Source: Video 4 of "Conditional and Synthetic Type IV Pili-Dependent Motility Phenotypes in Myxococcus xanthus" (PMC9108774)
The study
M. xanthus, a rod-shaped soil bacterium, moves on surfaces by two systems: social (S) motility, powered by extension and retraction of type IV pili, and adventurous (A) motility, which uses a separate motor. The authors delete the gene sglS and test what it does in S-motility, at 33°C (optimal growth temperature) and at 24°C.

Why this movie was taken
It is one of a set comparing individual cell movements of the deletion mutant and its parent strain at the two temperatures. This one shows the ΔsglS aglB1 mutant at 24°C; the aglB1 mutation removes A-motility. Cells were grown at 24°C, then spotted on a soft 0.5% agar pad (CTT medium with 2 mM CaCl2) and filmed once the spot had dried. Single panel, greyscale transmitted light, 60x oil objective, no fluorescent marker. One frame every 20 s for about 1 h; clock at lower left. The printed scale bar is 50 µm (the caption it refers to says 5 µm).

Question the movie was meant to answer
Do individual cells lacking sglS move on soft agar at 24°C, and if so, how?

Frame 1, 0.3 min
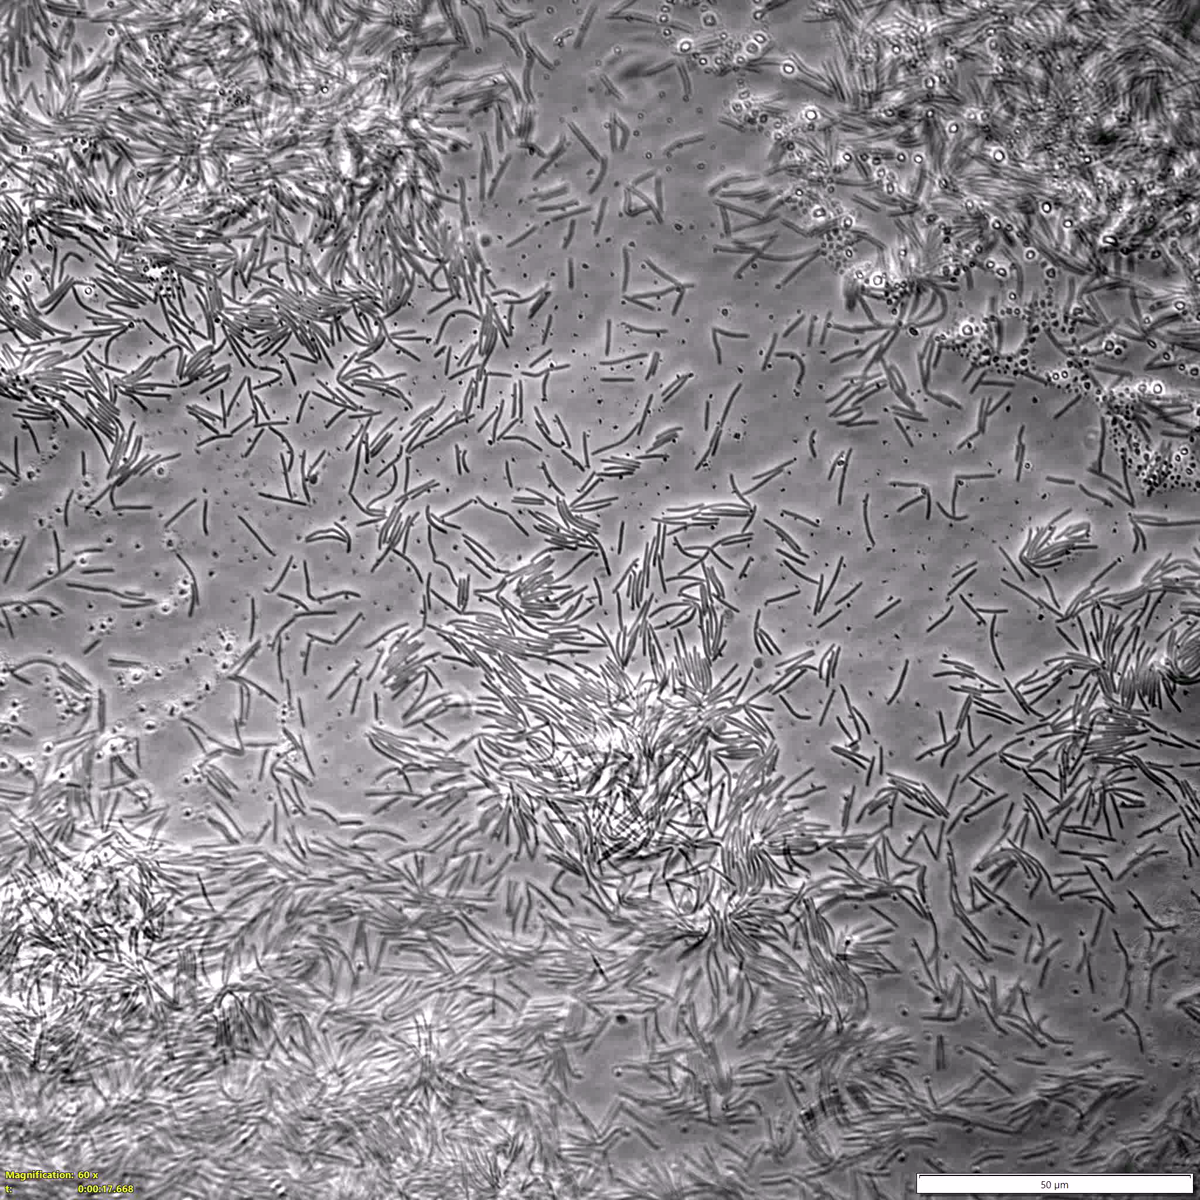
Each rod here is a *Myxococcus xanthus* cell, about 5–7 µm long by the printed 50 µm bar, a normal length for this species. In S-motility, type IV pili extend from the leading pole, attach to the substrate or to exopolysaccharide on neighbours, and retract through the PilT motor, dragging the cell forward. From other work, this suits soft, wet agar and cells within pilus reach of each other, and cells reverse by switching the piliated pole. Because aglB1 disables A-motility, sustained, self-directed travel should come from pili, whereas drift, drying flow or pushing by growing neighbours would move cells passively. The experiment therefore asks whether pilus-driven movement survives without SglS at 24°C.

The population now offers every social setting at once: isolated cells on open agar, small rafts packed side by side, and dense heaps where cells cross in layers. Isolated cells point in many directions, while neighbours in rafts share an axis. The rafts could reflect cohesion through pili and exopolysaccharide, but settling and drying of the spot could also produce them, so grouping alone does not show working S-motility. The small round bodies among the cells may be rounded or lysed cells, or medium residue. A single frame cannot show whether anyone is moving; lone and grouped cells can now be compared.

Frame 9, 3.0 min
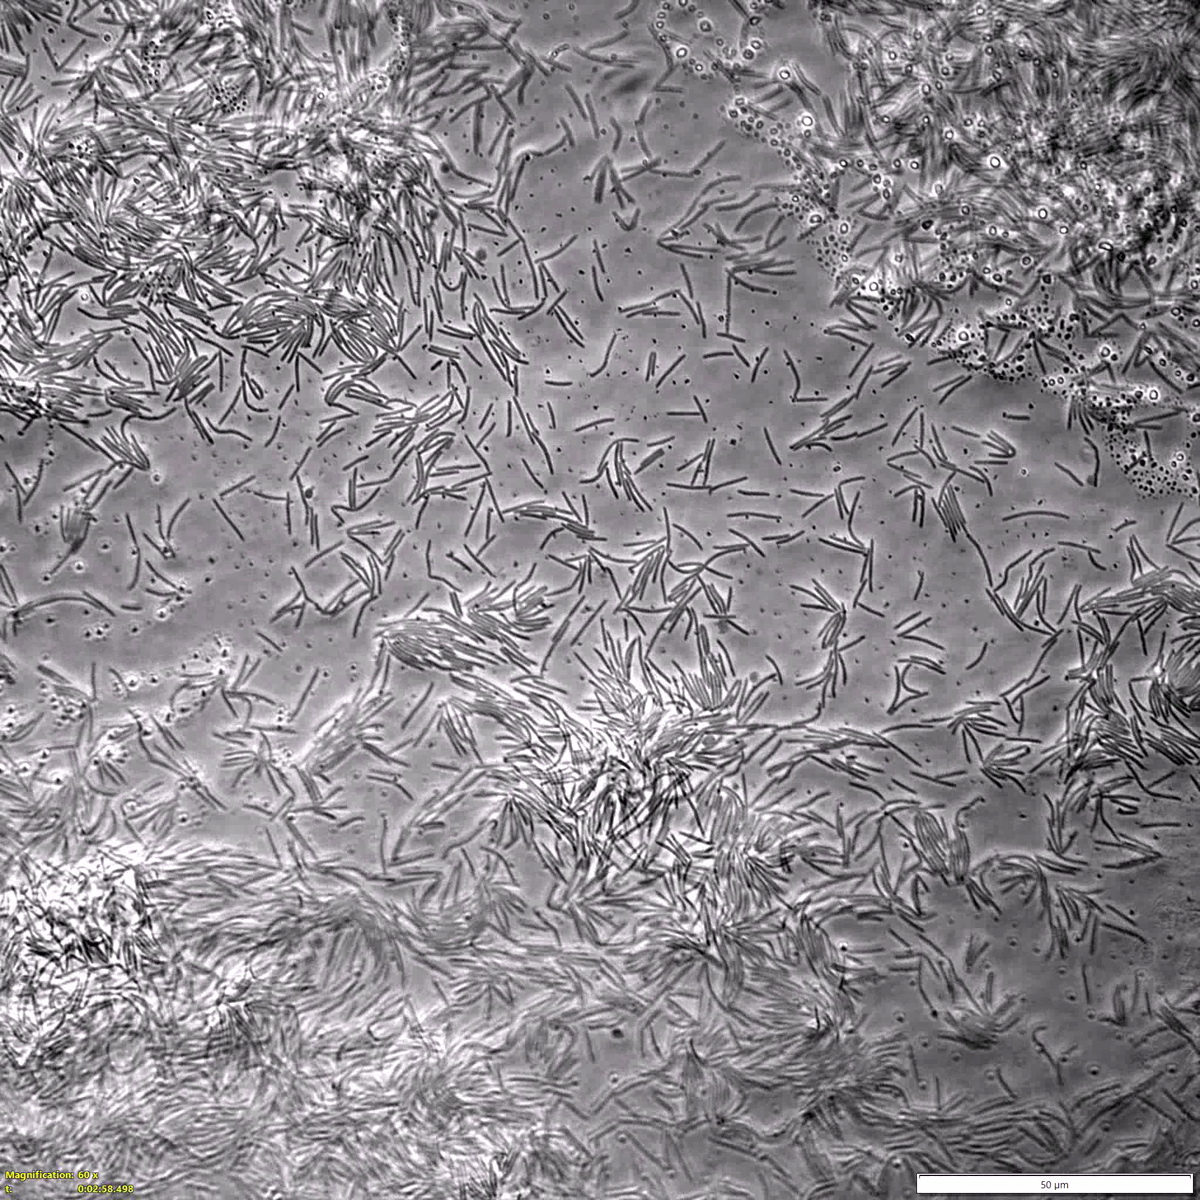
Cells without SglS are actively moving at 24°C, and much of the motion is in groups. On the left flank of the central heap, a compact raft draws out into a file that advances roughly 10–20 µm in under three minutes. Cells behind it converge into a tight, aligned stream, and a second tongue of side-by-side cells later leaves the heap below it. In the open area, single cells and small groups also change position and partners, though not every cell can be followed at this frame spacing.

The round bodies stay put while the rods rearrange in different directions, which argues against drift or drying flow. Growth is far too slow to push cells this far in minutes. With A-motility disabled, pilus retraction is the likely motor, probably with pili pulling on neighbours or their exopolysaccharide, which would favour cohesive streams. SglS is therefore not essential for movement here, but whether its loss reduces efficiency needs the parent strain.

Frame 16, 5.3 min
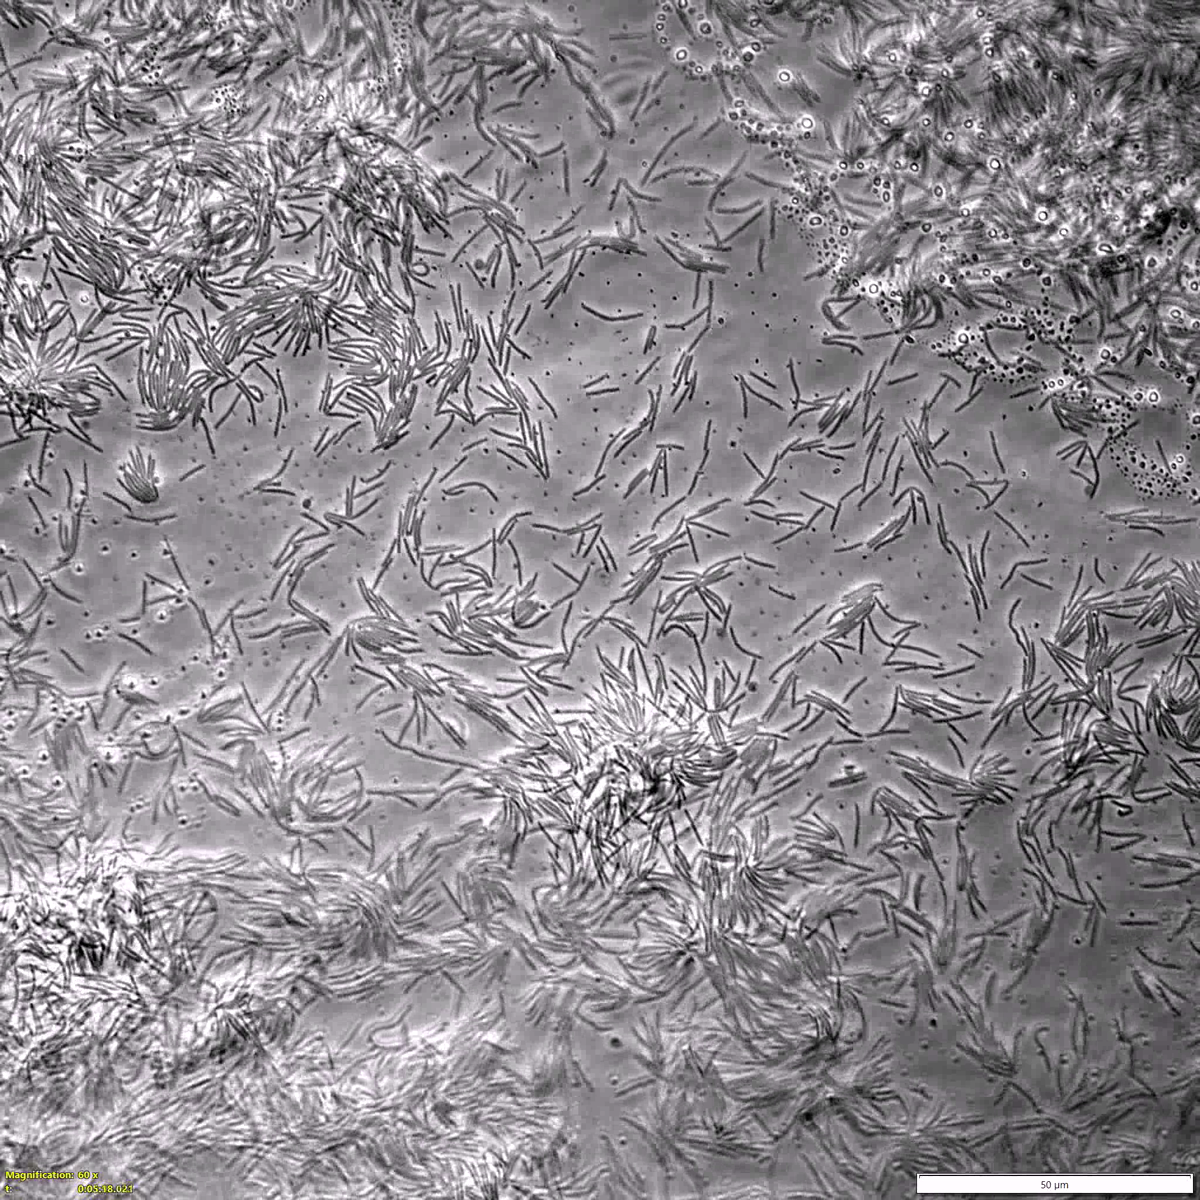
Cells lacking SglS keep moving, but as groups that are constantly remade rather than as lasting streams. The raft on the left flank of the central heap bends its leading tip into a hook, straightens, then thins into a narrow file, while its front gains only about 5–7 µm, so its earlier advance has slowed. The tongue below it opens into a fan. Farther left, a straight bundle curls into an arc over about a minute, with its cells turning together. A compact tuft also assembles on open agar near the left-hand mass.

In many fans, several cells meet at one end and splay at the other. Type IV pili act at the pole, so these shapes probably reflect poles pulling toward shared neighbours or exopolysaccharide, though jamming could also produce them. Scattered cells in the clearing also regroup into pairs and short chains, while the round bodies remain fixed, again arguing against flow. Twenty-second sampling cannot establish polarity reversals or whether lone cells travel without contact.

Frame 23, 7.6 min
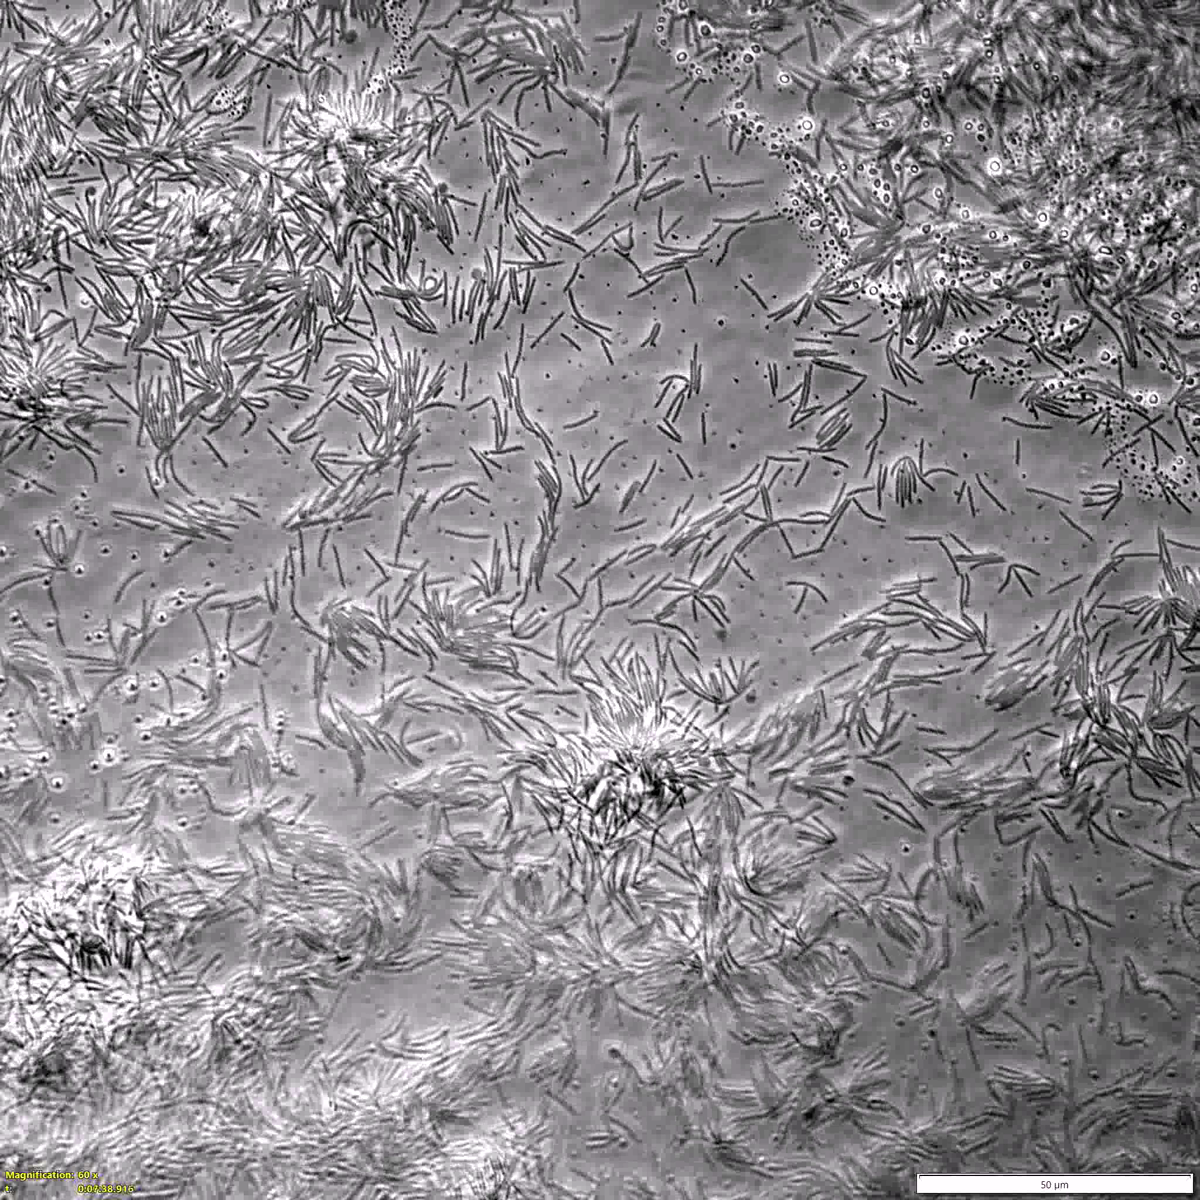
Cells lacking SglS now travel between groups and link them. A narrow bundle leaves the upper-left mass and crosses the clearing toward the cells above the central heap, its leading end gaining very roughly 15–20 µm in just over two minutes, with a tail of nearly end-to-end cells behind it. Another string of cells lies diagonally across the clearing, while the compact tuft near the left-hand mass loosens into an elongated bundle. Between the lower-left and central heaps, a basket-like fan closes the gap to the layer below by about 6.3 min, then merges with it into a curved stream.

Pilus retraction onto the cell or exopolysaccharide ahead would probably pull cells into such files, though following a wetter or polymer-lined path could produce them too. The heap cores stay largely in place while their margins are remodelled, perhaps because pulls in opposing directions cancel there. Some single cells lie apart in the clearing, but their paths are not clear enough to show unaided travel.

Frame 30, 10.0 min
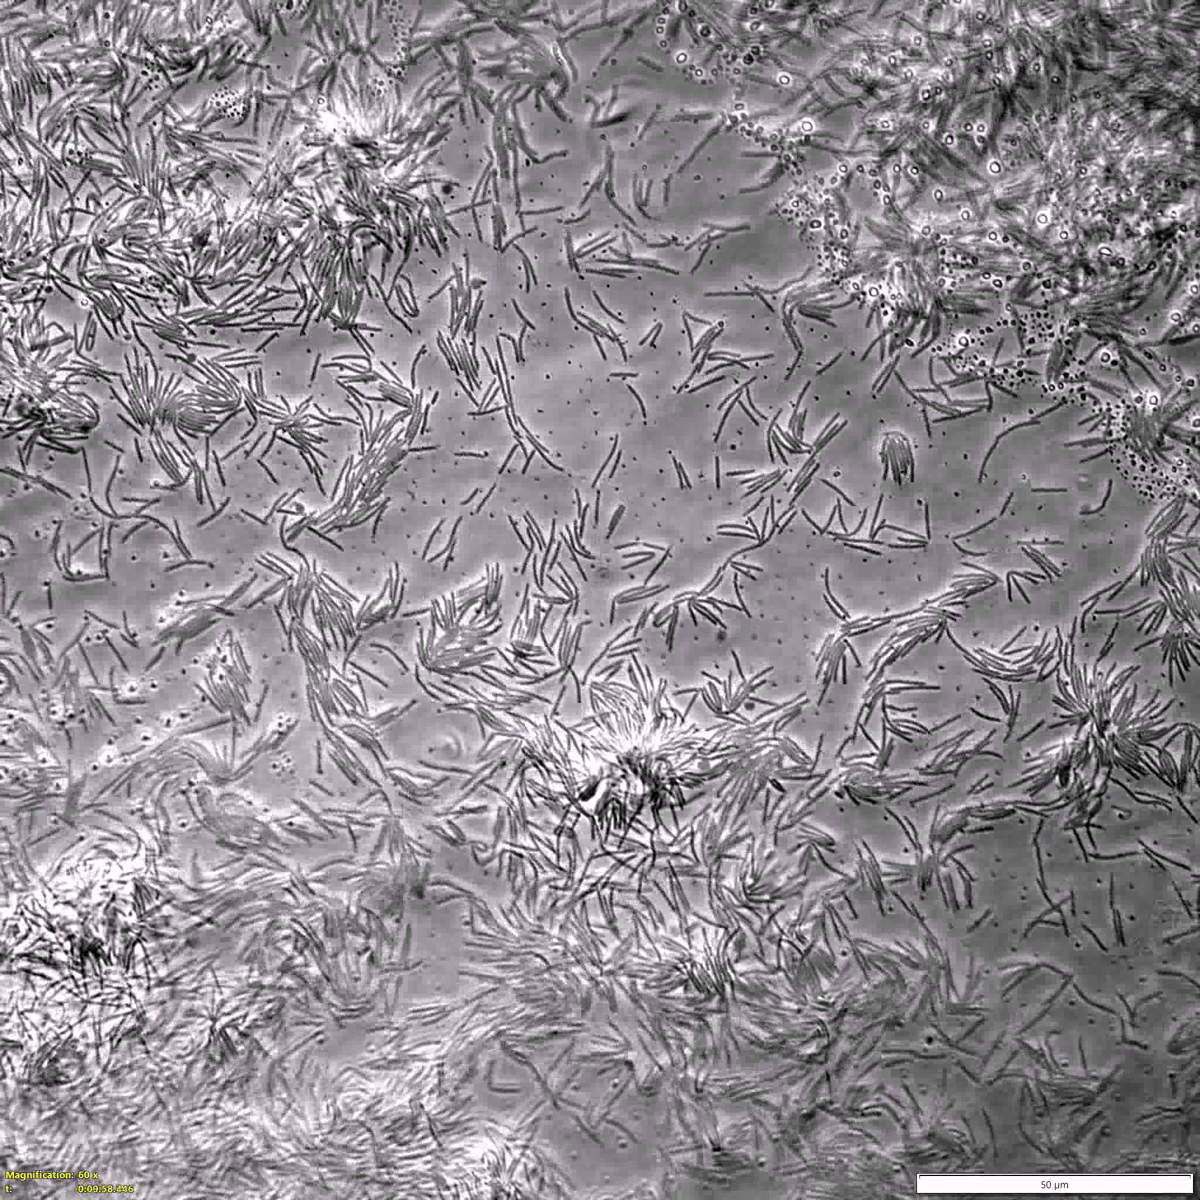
Cells lacking SglS keep swapping partners: one group dissolves as another consolidates. Below the upper-left mass, a loose bundle moves toward the tail of a curved raft and reaches it by about 8.3 min. The cells then turn away from the raft and collect just beyond its tip, a shift of very roughly 10-15 µm in little over a minute. By 10 min they appear to have joined the cells below, extending a staggered stream toward the central heap. The raft itself closes from an open arc into a dense, side-by-side body.

The links across the clearing did not last. The narrow bundle and the diagonal string have broken into short fans and pairs, so they were transient contacts rather than established trails. Reversible pilus attachment and retraction would probably allow this rapid exchange, since no bond needs to persist. One compact tuft to the right of the clearing barely moves, so cohesion alone does not produce travel; its cells may be pulling against one another.

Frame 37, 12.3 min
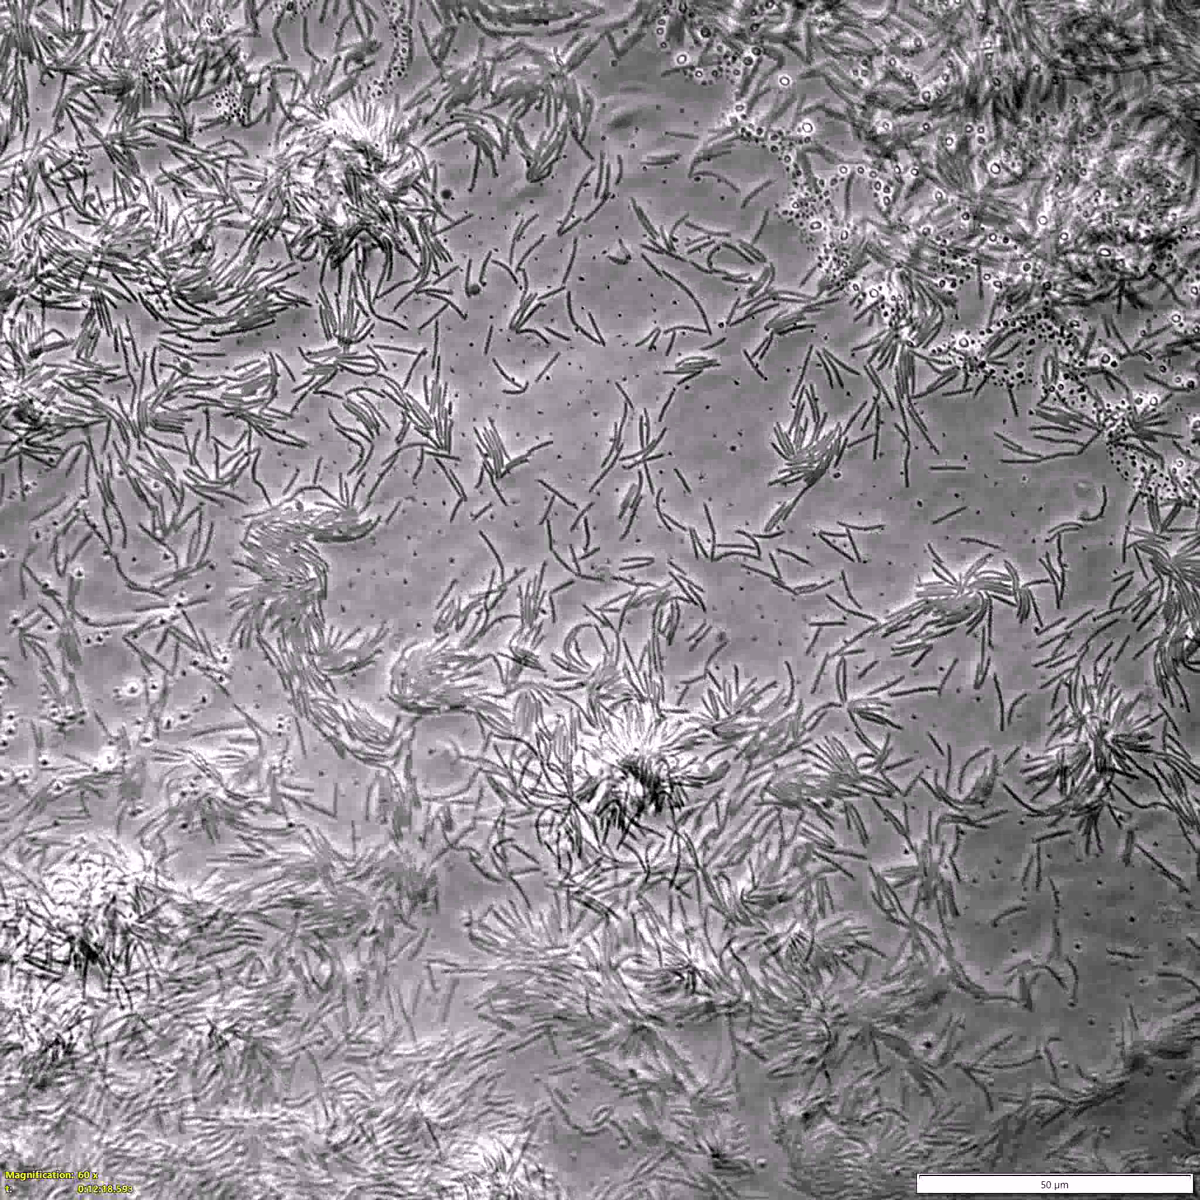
Cells lacking SglS now travel as a coherent, turning body. The curved raft below the upper-left mass thins at its rear, separates from the cells behind it at about 11.0-11.6 min, and feeds around a sharp corner into the stream below. Its trailing edge moves very roughly 20 µm over the interval, and the two groups become one thick, S-shaped stream. The cells reorient as they round the bend, which suggests that each is guided by those ahead, probably through pilus contacts with them or their exopolysaccharide, rather than the raft sliding as a rigid block. A shared polymer-lined path remains possible.

Single cells move too. One rod in the clearing slides about 9 µm along its own axis between 11.0 and 12.0 min, touching no other cell, though neighbours lie roughly 3-5 µm away. Pili reaching those neighbours or exopolysaccharide on the agar could pull it; body contact is not needed. The compact tuft that looked stalled at 10.0 min has left its spot, possibly merging with the fan beside it. An isolated curved cell near the right-hand mass hardly shifts, so it may be stuck or immotile rather than merely short of contact.

